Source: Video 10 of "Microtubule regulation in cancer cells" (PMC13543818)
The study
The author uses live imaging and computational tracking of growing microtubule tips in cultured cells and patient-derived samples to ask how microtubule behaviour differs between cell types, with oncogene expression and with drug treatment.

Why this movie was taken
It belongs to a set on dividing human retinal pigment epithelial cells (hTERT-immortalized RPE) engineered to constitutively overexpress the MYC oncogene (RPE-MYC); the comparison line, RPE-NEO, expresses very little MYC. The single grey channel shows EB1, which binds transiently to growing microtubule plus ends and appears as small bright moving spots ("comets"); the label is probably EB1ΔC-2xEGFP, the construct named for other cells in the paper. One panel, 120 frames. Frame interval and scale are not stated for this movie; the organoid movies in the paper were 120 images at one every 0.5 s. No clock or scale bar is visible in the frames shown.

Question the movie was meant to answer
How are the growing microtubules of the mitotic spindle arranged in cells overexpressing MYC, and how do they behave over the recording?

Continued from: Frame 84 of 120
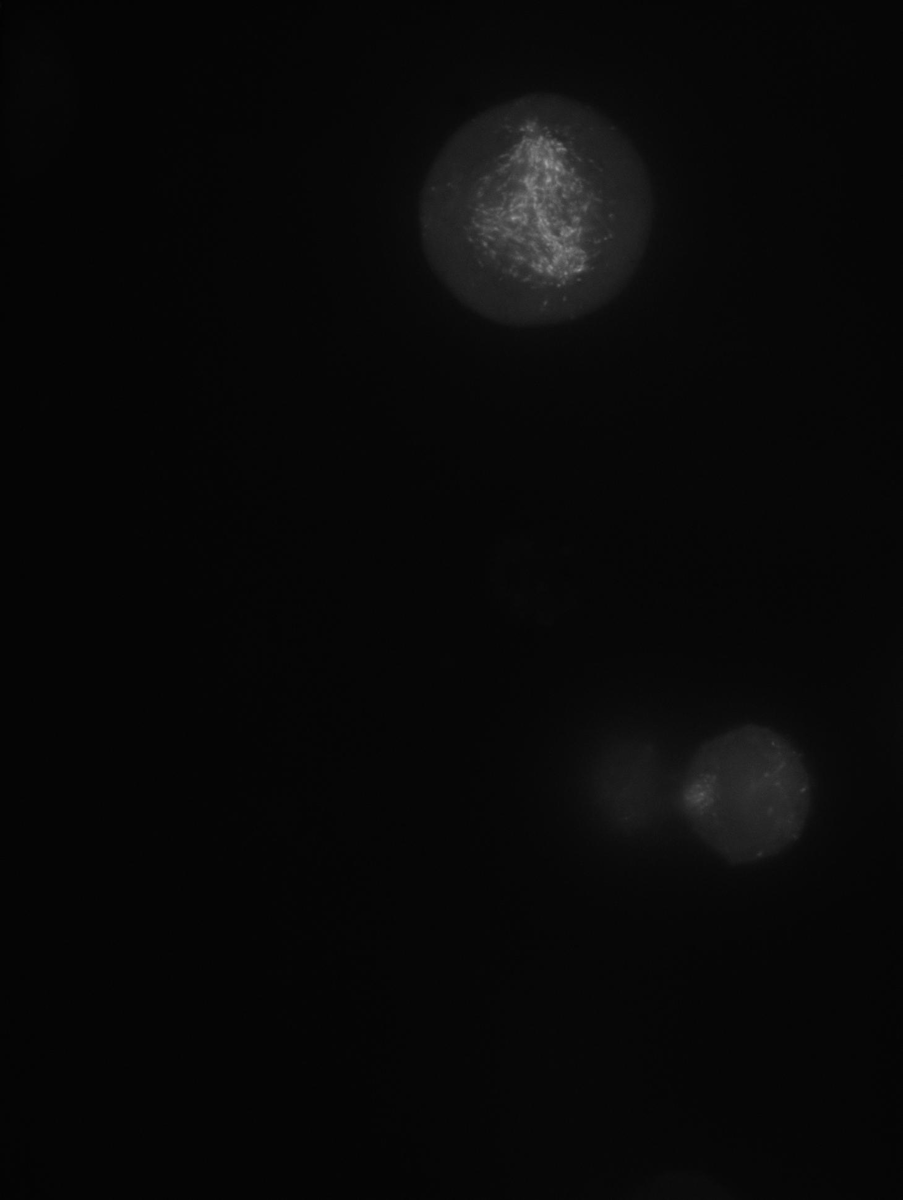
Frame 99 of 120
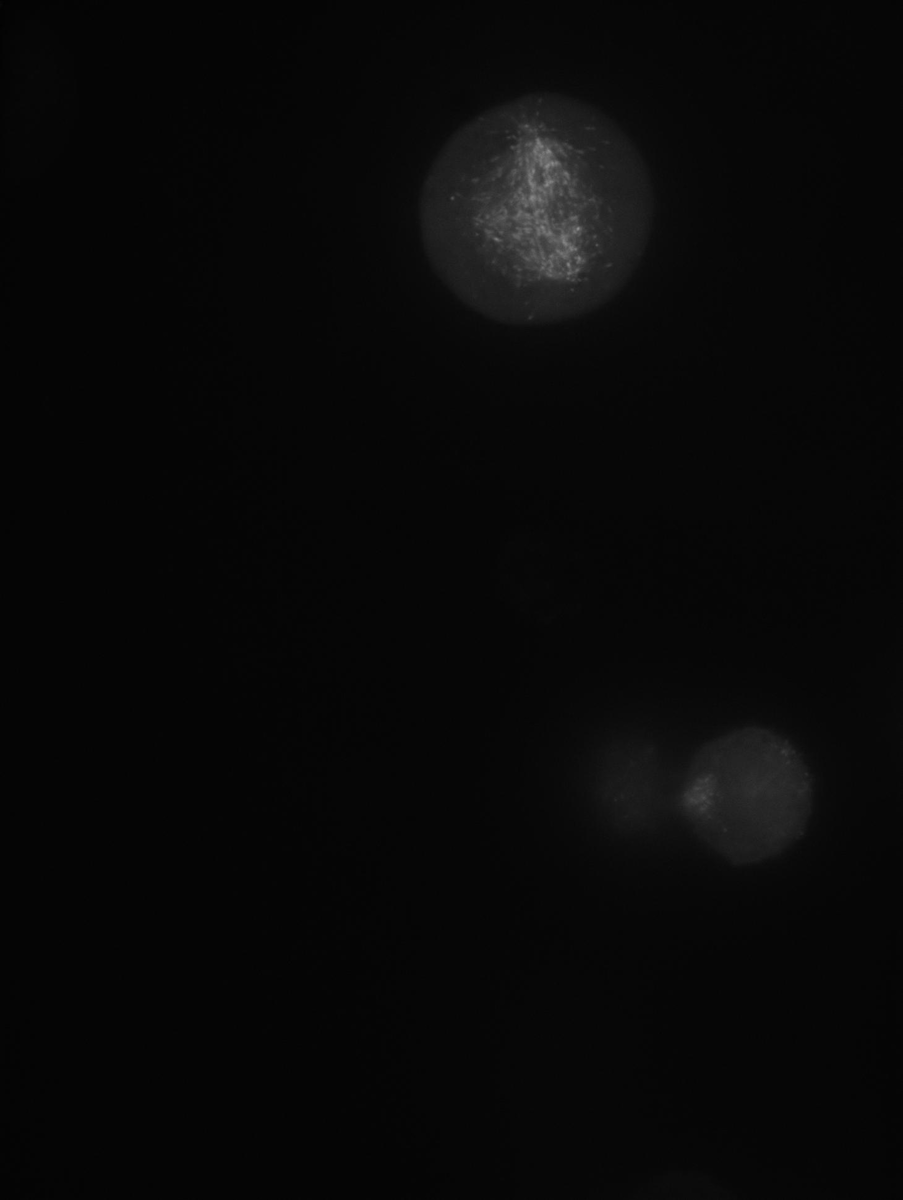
The focused pole is sending out a fuller aster while the spindle holds its triangular outline and length. Comets now converge on a sharp apex just beneath the cortical knot, and isolated tips spread from this region along both sides and toward the adjacent cortex. This supports placing the organizing centre at or near the gap noted at frame 84, probably a centrosome with minus ends gathered around it. Continued nucleation would replenish the aster, although a small focus change could also reveal more tips.

Inside the spindle, the curved route into the opposite cluster stays traceable through the first half of the interval, then loosens into a mesh and by its end is fainter than at any time so far. Straighter comet rows run from the pole to the centre. The fading fits fluctuating plus-end growth along a bundle, but the route may also be reorganizing or leaving focus.

A tip close to the far cortex again hints at astral growth from the opposite cluster. The flank has scattered rows, yet tips among them still grow inward and along the edges from the margin, so the third focus persists. Nothing suggests anaphase.

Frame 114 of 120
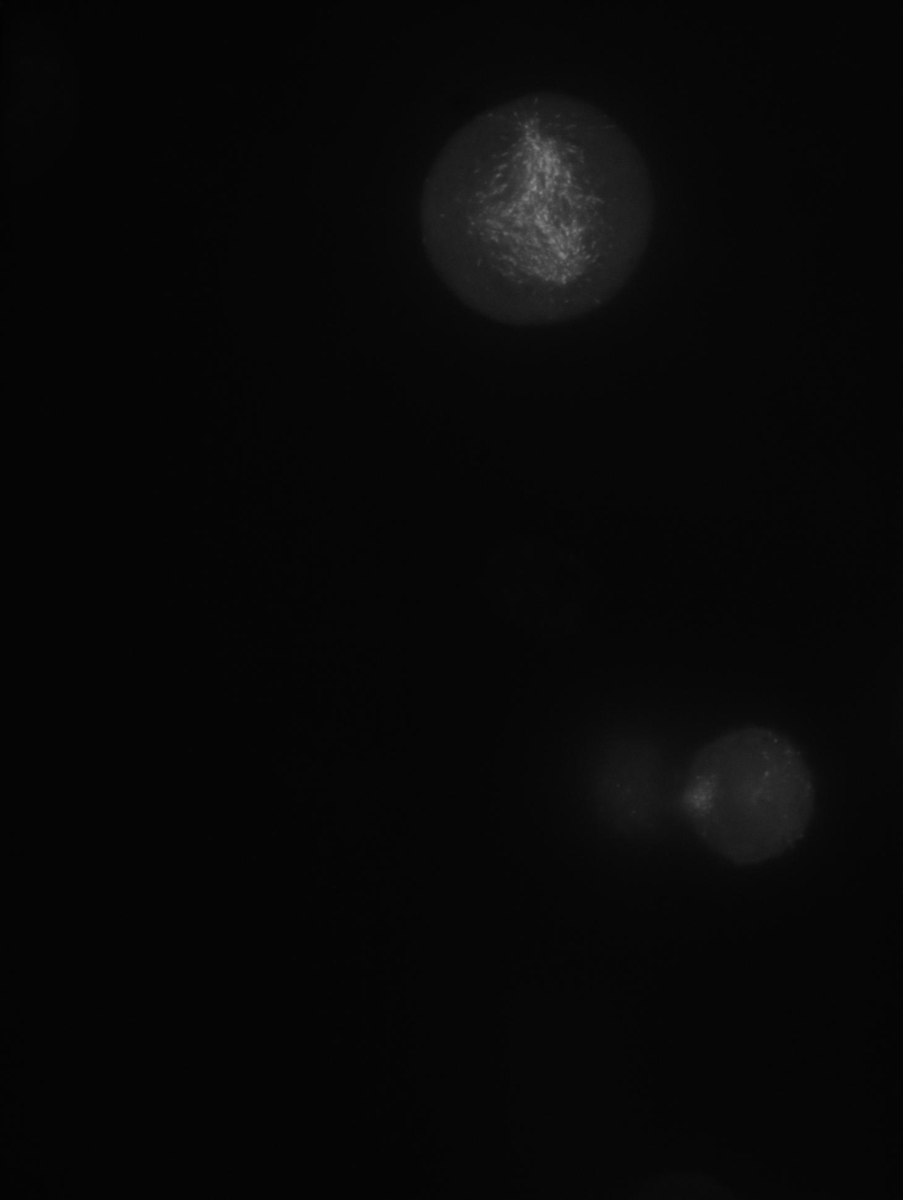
The spindle has again concentrated plus-end growth into three arms, and both its broad opposite end and its flank now look more like poles. From the focused pole, dense comets run to the spindle centre, then split toward the flank and the opposite cluster. The route into the opposite cluster is faint early in the interval and recovers late along nearly its old line, though less sharply than around frame 54. This supports a lasting bundle with fluctuating tip density, although focus changes could contribute.

In the opposite cluster, comet rows now converge on a blunt apex, and several isolated tips lie between it and the far cortex, growing toward it. At the flank, rows narrow to an apex at the spindle's edge early in the interval, and tips grow from there into the spindle. Each of the three corners is thus a source of growth, which makes a tripolar array the best reading; an obliquely viewed bipolar spindle would not explain the inward growth from the flank. Few tips leave the flank for its own cortex, so this third focus may lack a strong aster or sit partly out of focus.

Comets now bridge the gap beneath the cortical knot and fan out from the knot itself, so the organizing centre probably lies close to the knot's inner edge. The spindle has not elongated, so there is still no sign of anaphase.

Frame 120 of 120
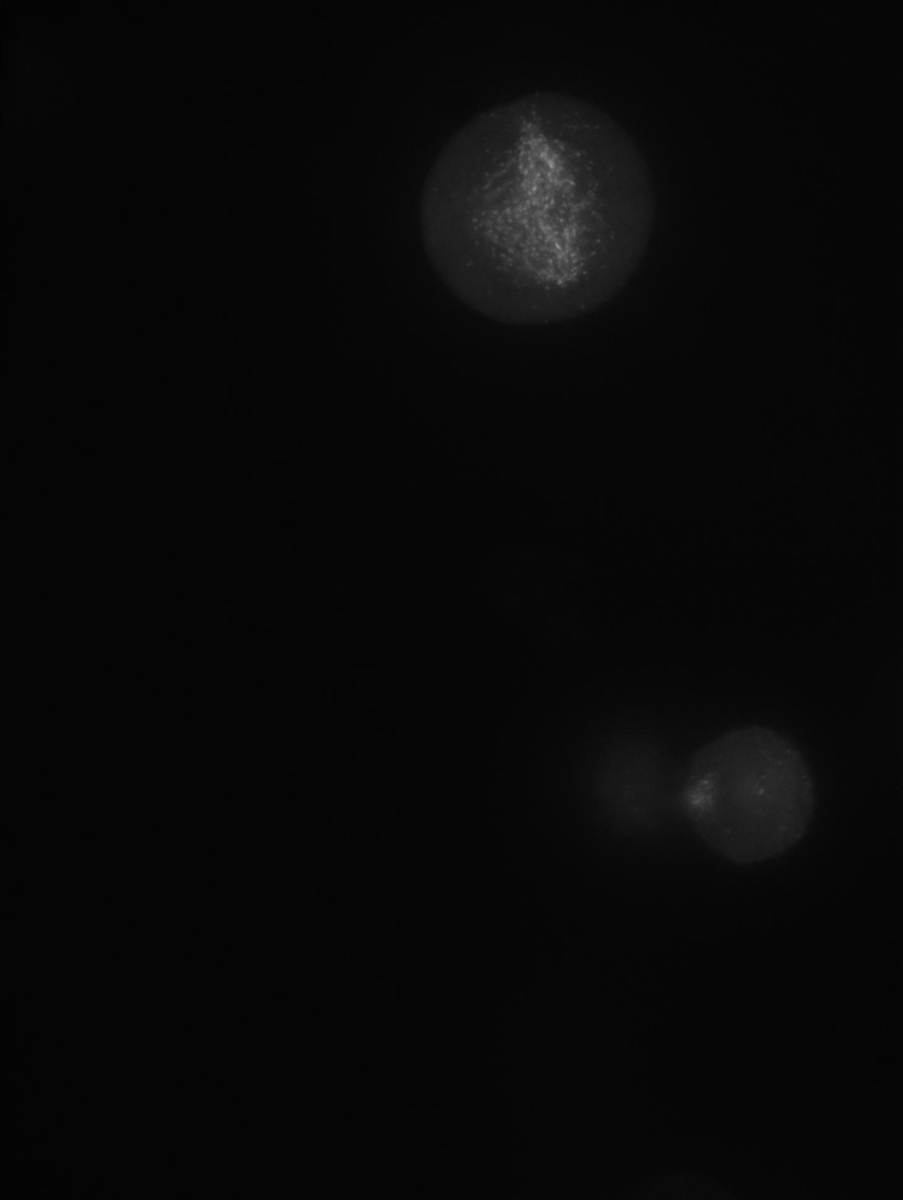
The spindle ends the recording still in a steady state: its triangular outline and length hold while the growing tips inside it are replaced. The three-armed pattern loosens over these few frames into a mesh of shorter, rounder comets. Slower growth would shorten EB1 comets, but the tips advance as far per frame as before, so the change more probably comes from focus, tilt or chance sampling than from slowing.

The opposite cluster keeps its blunt apex, and isolated tips now lie closer to the far cortex, one almost touching it. This strengthens the case for a second pole with astral microtubules. At the focused pole, tips still reach the adjacent cortex and form a row leading off to one side.

The flank never produced an aster reaching its own cortex, but throughout the recording it has sent plus ends into the spindle and along its edges. Growth is therefore organized from three foci, and a tripolar spindle is the likeliest explanation; only a centrosome label could show whether the third focus is a true centrosomal pole. No anaphase was seen, but without the frame interval this cannot be called a mitotic delay, and this cell alone cannot link the geometry to MYC.

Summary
The mitotic cell maintains a spindle whose shape outlasts the microtubule tips growing within it. EB1 marks polymerizing plus ends, so the comets show where microtubules are elongating, not the whole lattice. From other work, nucleation replaces microtubules lost to catastrophe while motors and crosslinkers hold the architecture.

Plus ends grow away from three places that stay put from start to finish: a sharply focused pole near the cortex, the broad opposite cluster, and the flank. The focused pole has a full aster. The opposite cluster sends tips into the spindle and, from frames 9–24 on, toward the far cortex. The flank sends tips into the spindle and along its edges but few toward its own cortex. Inside, a route from the spindle centre into the opposite cluster keeps nearly the same line, strongest around frames 41–61, faint near frame 101 and partly recovered by frame 114; the arm toward the flank is sharp only around frames 39–46. Tips advance about half a percent of the cell's width per frame, with no lasting slowdown. The outline and length hold and no anaphase occurs. Signal falls by nearly half in both the mitotic cell and the daughter, as bleaching would do, so dimming cannot be read as less growth. The interval is unstated; at the organoid movies' 0.5 s, the recording would last about one minute.

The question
The movie largely answers how growth is arranged. Growing microtubules form a stable triangular array organized from three foci, most likely a tripolar spindle. The evidence is direction rather than outline: in the flank region, roughly a third to a half of the traced tips fit neither of the other two centres, and most of these fan out from the flank in every interval. A clearly bipolar spindle in another movie of the paper shows almost no such growth, so a tilted bipolar spindle is now the weaker explanation. Whether the flank focus holds a centrosome is not shown. Absolute growth speed and mitotic timing cannot be obtained without scales. Elsewhere, MYC overexpression alters spindle morphology and shortens spindles [PMC6731591], but one cell, without an identified RPE-NEO comparison, cannot show that MYC causes this arrangement.

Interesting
1. The route into the opposite cluster is reused by successive tips for most of the recording, and returns along nearly the same line after fading near frame 101. A stable bundle may repeatedly template or guide new growth. Confidence is moderate, because focus could mimic the fading. Fast volumetric imaging of EB1 with a tubulin label, then partial depletion of augmin or PRC1, would test branching against crosslinking.

2. The three foci differ. At the focused pole, outward and inward growth part at the inner edge of a small comet knot, probably where the centrosome lies, whereas the flank focus sends almost nothing toward its own cortex. The flank may be an acentrosomal or fragmented pole, or a centrosome whose astral tips lie out of focus. Confidence is low. Centrin and pericentrin labels with volume imaging would distinguish these.

3. The mitotic cell is about 1.7 times as wide as the in-focus daughter, more than halving its volume at division would predict, and about 1.25–1.4 times as wide as rounded mitotic cells in two other movies of the paper, if magnification is the same. It may be polyploid after failed cytokinesis, with extra centrosomes that were not fully clustered. In p53-null RPE1 cells made tetraploid, about 80% still divide in a bipolar way [PMC11287020], so a third pole would be a minority outcome there. Confidence is low, because flattening or focal plane could mislead. Volume imaging, DNA content and centriole counts across RPE-MYC and RPE-NEO would test this.

